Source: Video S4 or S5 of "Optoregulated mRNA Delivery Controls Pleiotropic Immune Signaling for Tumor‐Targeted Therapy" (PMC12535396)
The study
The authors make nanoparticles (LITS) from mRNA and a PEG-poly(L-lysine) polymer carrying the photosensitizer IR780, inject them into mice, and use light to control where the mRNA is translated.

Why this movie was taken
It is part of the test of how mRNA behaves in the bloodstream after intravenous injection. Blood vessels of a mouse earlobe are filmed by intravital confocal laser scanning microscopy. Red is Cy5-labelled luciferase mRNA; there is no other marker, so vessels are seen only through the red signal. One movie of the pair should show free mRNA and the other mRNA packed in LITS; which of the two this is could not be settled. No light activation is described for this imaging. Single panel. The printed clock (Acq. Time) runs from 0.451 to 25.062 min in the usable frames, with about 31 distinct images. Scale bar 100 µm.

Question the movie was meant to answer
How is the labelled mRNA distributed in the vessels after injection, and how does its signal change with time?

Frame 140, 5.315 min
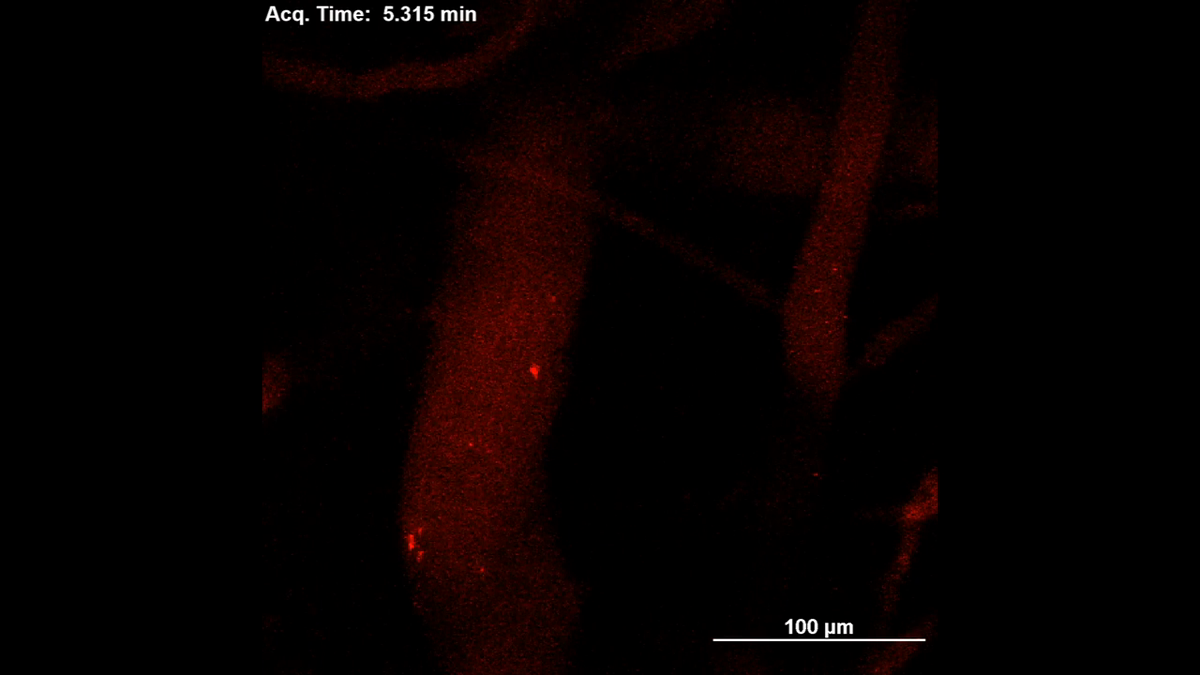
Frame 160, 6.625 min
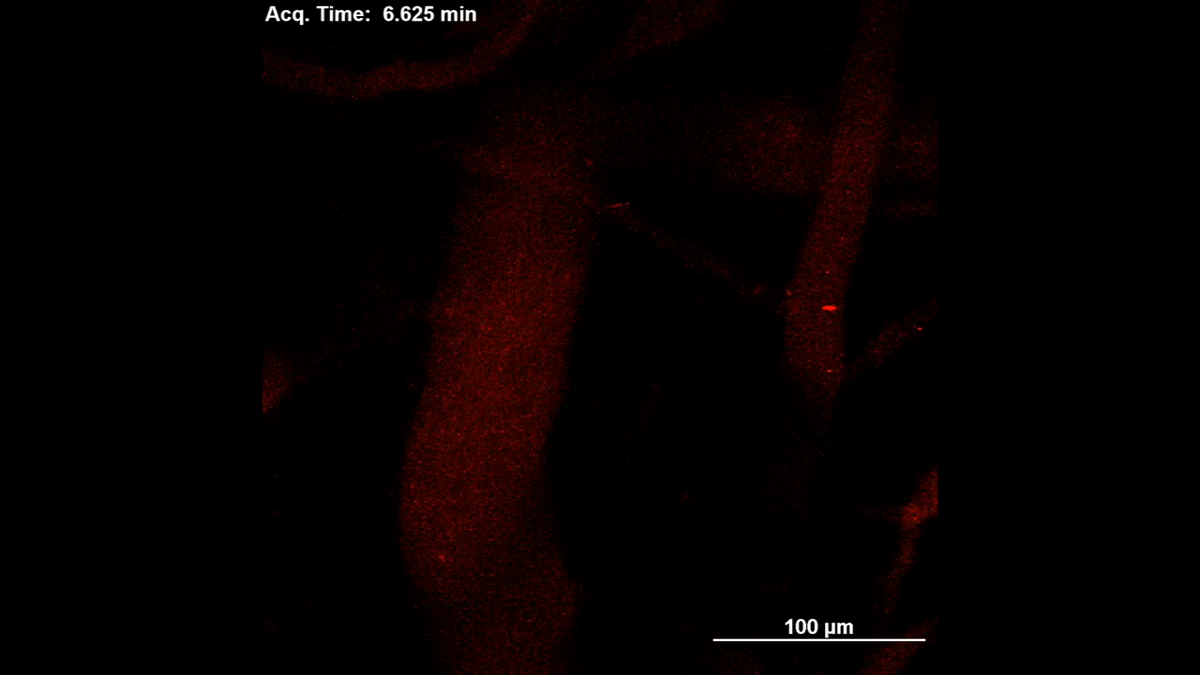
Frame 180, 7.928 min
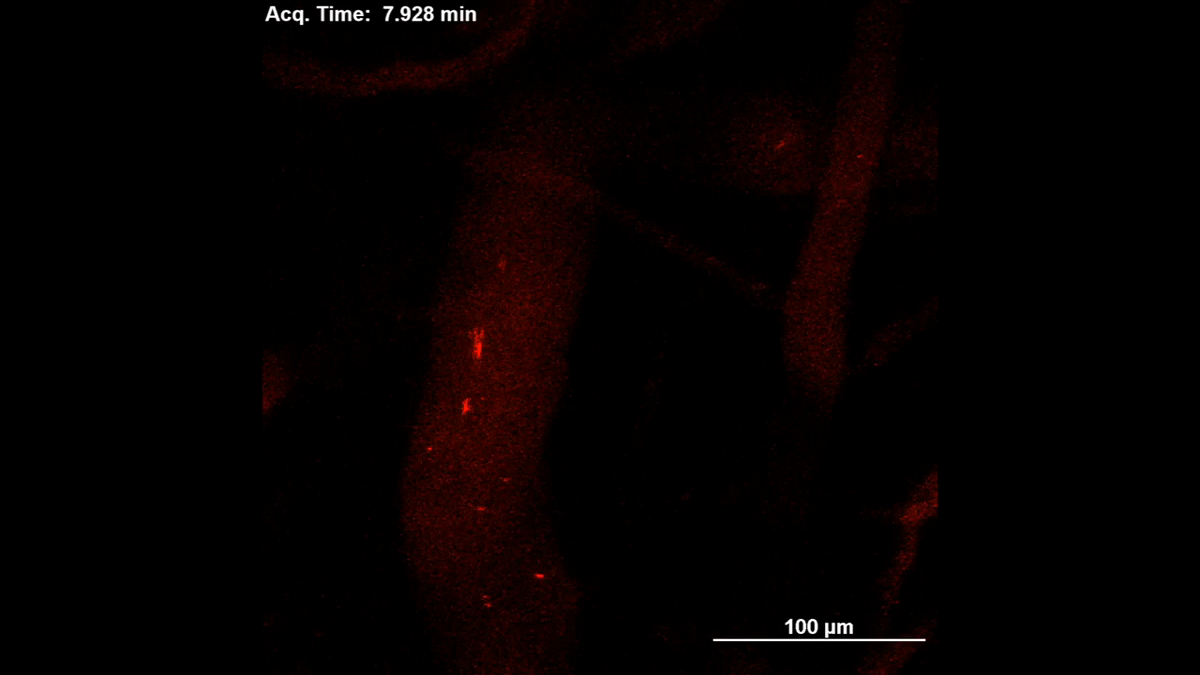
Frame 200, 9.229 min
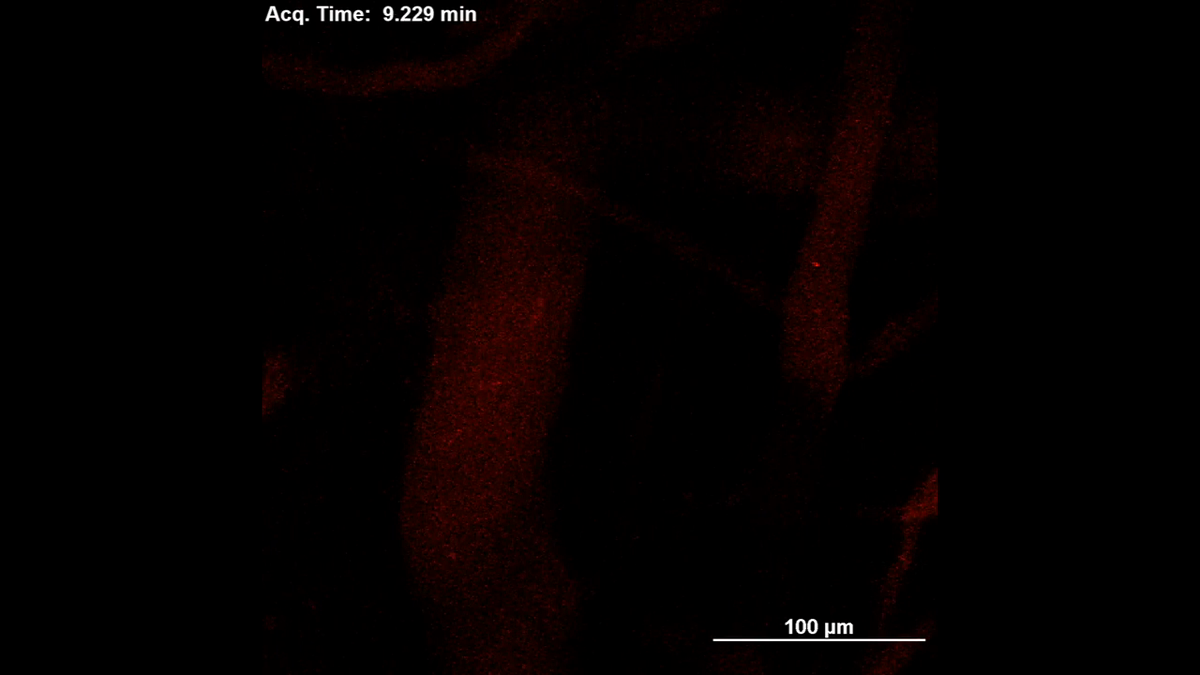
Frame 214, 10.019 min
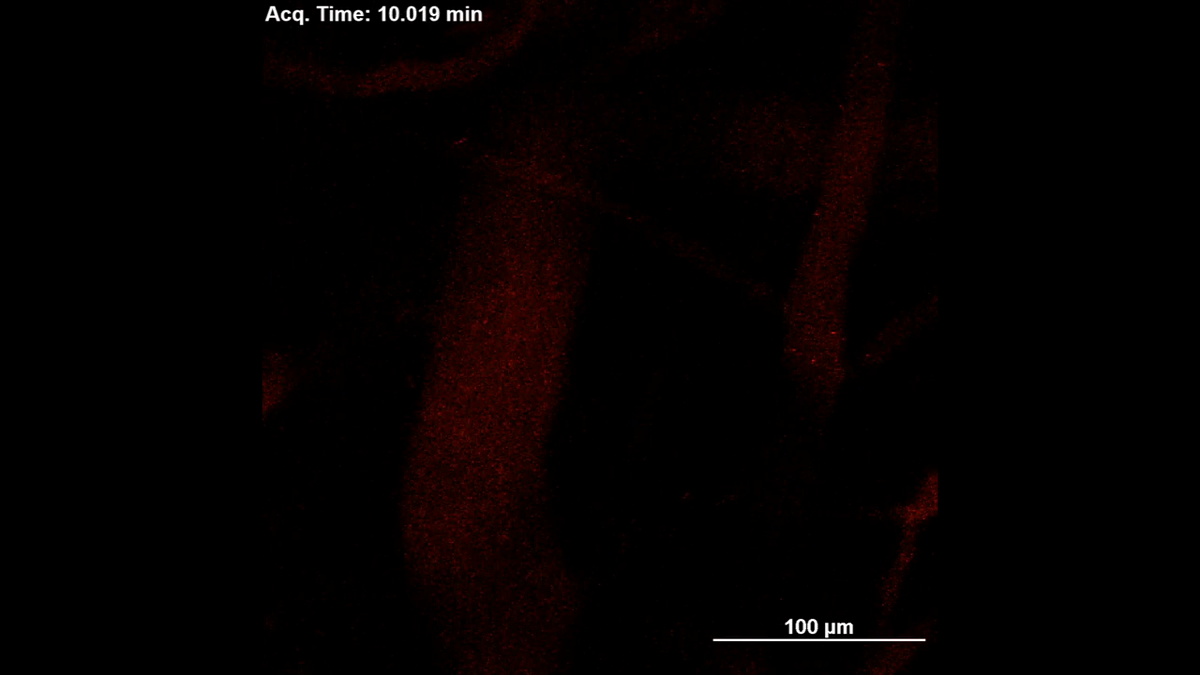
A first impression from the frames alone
Large Cy5-bearing bodies appear late and in bursts although no carrier was injected. Seen: fine specks and thin streaks pass from the first minutes. Bodies of about 5 µm or more that stay coherent over many scan lines are prominent only from about 4.8 min. They peak at 5.315 min (a compact body plus a ragged cluster about 15 µm long) and at 7.928 min (about eight spots, including bodies about 14 and 8 µm long), with three more at 9.620 min. The images at 8.318 and 8.704 min are almost empty. Plasma dimming alone does not obviously explain the delay, because the brightest late bodies would probably still stand out against plasma at 3.0-3.5 min, when the venule held very few. Known: platelets, leukocytes and plasma proteins can associate with foreign RNA. Inference: naked mRNA or its fragments may load onto blood cells, or form RNA-protein or platelet aggregates, within minutes, giving a particulate pool beside the clearing plasma pool. Packaged mRNA might avoid this. The free-mRNA identity rests on the movie title cited in the notes.

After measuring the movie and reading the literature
Naked mRNA forms clumps in mouse blood
In one mouse given unprotected fluorescent mRNA, bright micrometre-sized bodies passed through the wide ear vein in 11 of 20 snapshots, against 0 of 20 in one mouse given packaged mRNA; the source paper already reports and marks these clumps.

What this movie cannot tell: what the bodies are made of, and whether they recur in other animals. There is one mouse per condition and no blood-cell marker or dye-only control. The reader's timing claim was tested and is not established.

Free messenger RNA injected into blood is expected to be cut up and cleared within minutes. Here part of its signal is particulate. The title card settles that this is Video S4, free Cy5-labelled mRNA; its partner is Video S5, mRNA in LITS.

The bodies are real. The largest in the wide vessel are at 5.315 min (26 um2) and 7.928 min (60 and 27 um2), with three at 9.620 min and none at 8.318 and 8.704 min. Inverting the contrast gives one hit. At one threshold, 11 of 20 free-mRNA images hold a body in the wide vessel and 0 of 20 LITS images do. Pasting free-mRNA bodies into LITS images recovers 392 of 400, so the absence is not blindness. It is not absolute: across all vessels LITS has 1 body against 34, and lower thresholds add a few, mainly in its first bright images. Images from one mouse are not independent animals.

Late bodies pasted into images from 1.9 to 4.4 min are recovered 62 of 63 times, so the reader was right that dimming alone could not hide them. But seven bodies were already there in seven early images, against fifteen in thirteen later ones (p=0.83). Larger or brighter bodies lean late, at most 2 against 11 (p=0.24). Clustering is significant only when small fragments are counted; whole-body counts fit chance (Fano 0.95-1.33). Before about 1.4 min bright plasma hides bodies.

The best explanation is the authors' own. They write that free mRNA 'exhibited aggregates with micrometer size' shortly after injection and that LITS did not. Figure 4c puts arrows on the same bodies at 5 and 8 min. The finding, and the idea that packaging avoids it, are therefore in the source paper. What is left as new is only a count.

Composition stays open: protein-RNA aggregates, clumps in the labelled stock, or platelets or leukocytes carrying Cy5. FCS in buffer argues against stock clumps but could miss rare ones. Platelets can take up DNA within minutes in vitro. In the nearest other paper opened, PMC11935287, unshielded mRNA polyplexes agglomerate within one minute in the same earlobe assay. Labelled platelets and leukocytes, free dye, and microscopy of the injected solution would decide.

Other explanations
1. Cy5-mRNA or fragments on or in platelets or leukocytes, or mixed RNA-platelet clumps. For: 4-8 um ragged bodies fit; platelets took up cell-derived DNA in vitro, plateau about 6 min (PMC7618233). Against: no marker; no significant rise with time. About 45% as a contributor; not separable from RNA-protein aggregates here.
2. Aggregates already in the injected solution, or made by the labelling reagent. For: candidates in the first minutes, no significant rise. Against: FCS in buffer gives free mRNA a diffusion coefficient of 20.4 um2/s (Fig. 1f legend), as for dispersed molecules, though FCS can miss rare large clumps. About 15-20%.
3. Autofluorescent or ordinary circulating bodies. Against: 0/20 LITS images in the wide vessel. About 5%.
4. Noise, compression or display artefact. Against: inverted contrast 1 hit v 30 positives (threshold 45, >=3 um2, 1.9-10 min). Under 2%.
5. True delayed onset or bursts. For: largest bodies at 5.3 and 7.9 min; every threshold >=10 um2 or >=60 leans late; small-fragment counts are clustered. Against: all early-late tests non-significant. About 25%.
6. Difference of animal, vessel or flow rather than cargo. Not excluded with one movie each; about 10%.

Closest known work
PMC12535396 (source, opened): same movie, same bodies, same contrast with LITS. Left as new: only the counts, and the finding that a delay is not established.
PMC11935287 (nearest other paper, opened): Nikon A1R earlobe-vein imaging of Mirus Label IT Cy5-mRNA; non-PEGylated polyplexes form several-micrometre agglomerates within 1 min and PEGylation reduces this; it cites agglomeration triggering platelet activation. Same assay and appearance; there the mRNA carried a polycation, here it was free.
PMC7618233 (opened): platelets capture extracellular DNA, plateau about 6 min in vitro. Bears on the platelet rival; DNA, not injected mRNA.
PMC3230610 and PMC6359661 (opened): no intravital aggregates of naked nucleic acid in the passages found.
Source references 32 and 33 could not be identified, because the text served has no reference list.

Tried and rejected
A first whole-field count was contaminated by fixed vessel edges and early shot noise, so it was replaced by a wide-vessel region with static structure removed. A first detector run gave no output. Timing tests: threshold sweep, inverted contrast, transplant recovery, rate, permutation and dispersion. Missing test added on review: transplant recovery into LITS and all-vessel counts. Row-by-row centroids to recover speed were uninformative. Eight literature searches found no open paper on free-mRNA aggregates in blood other than the source.

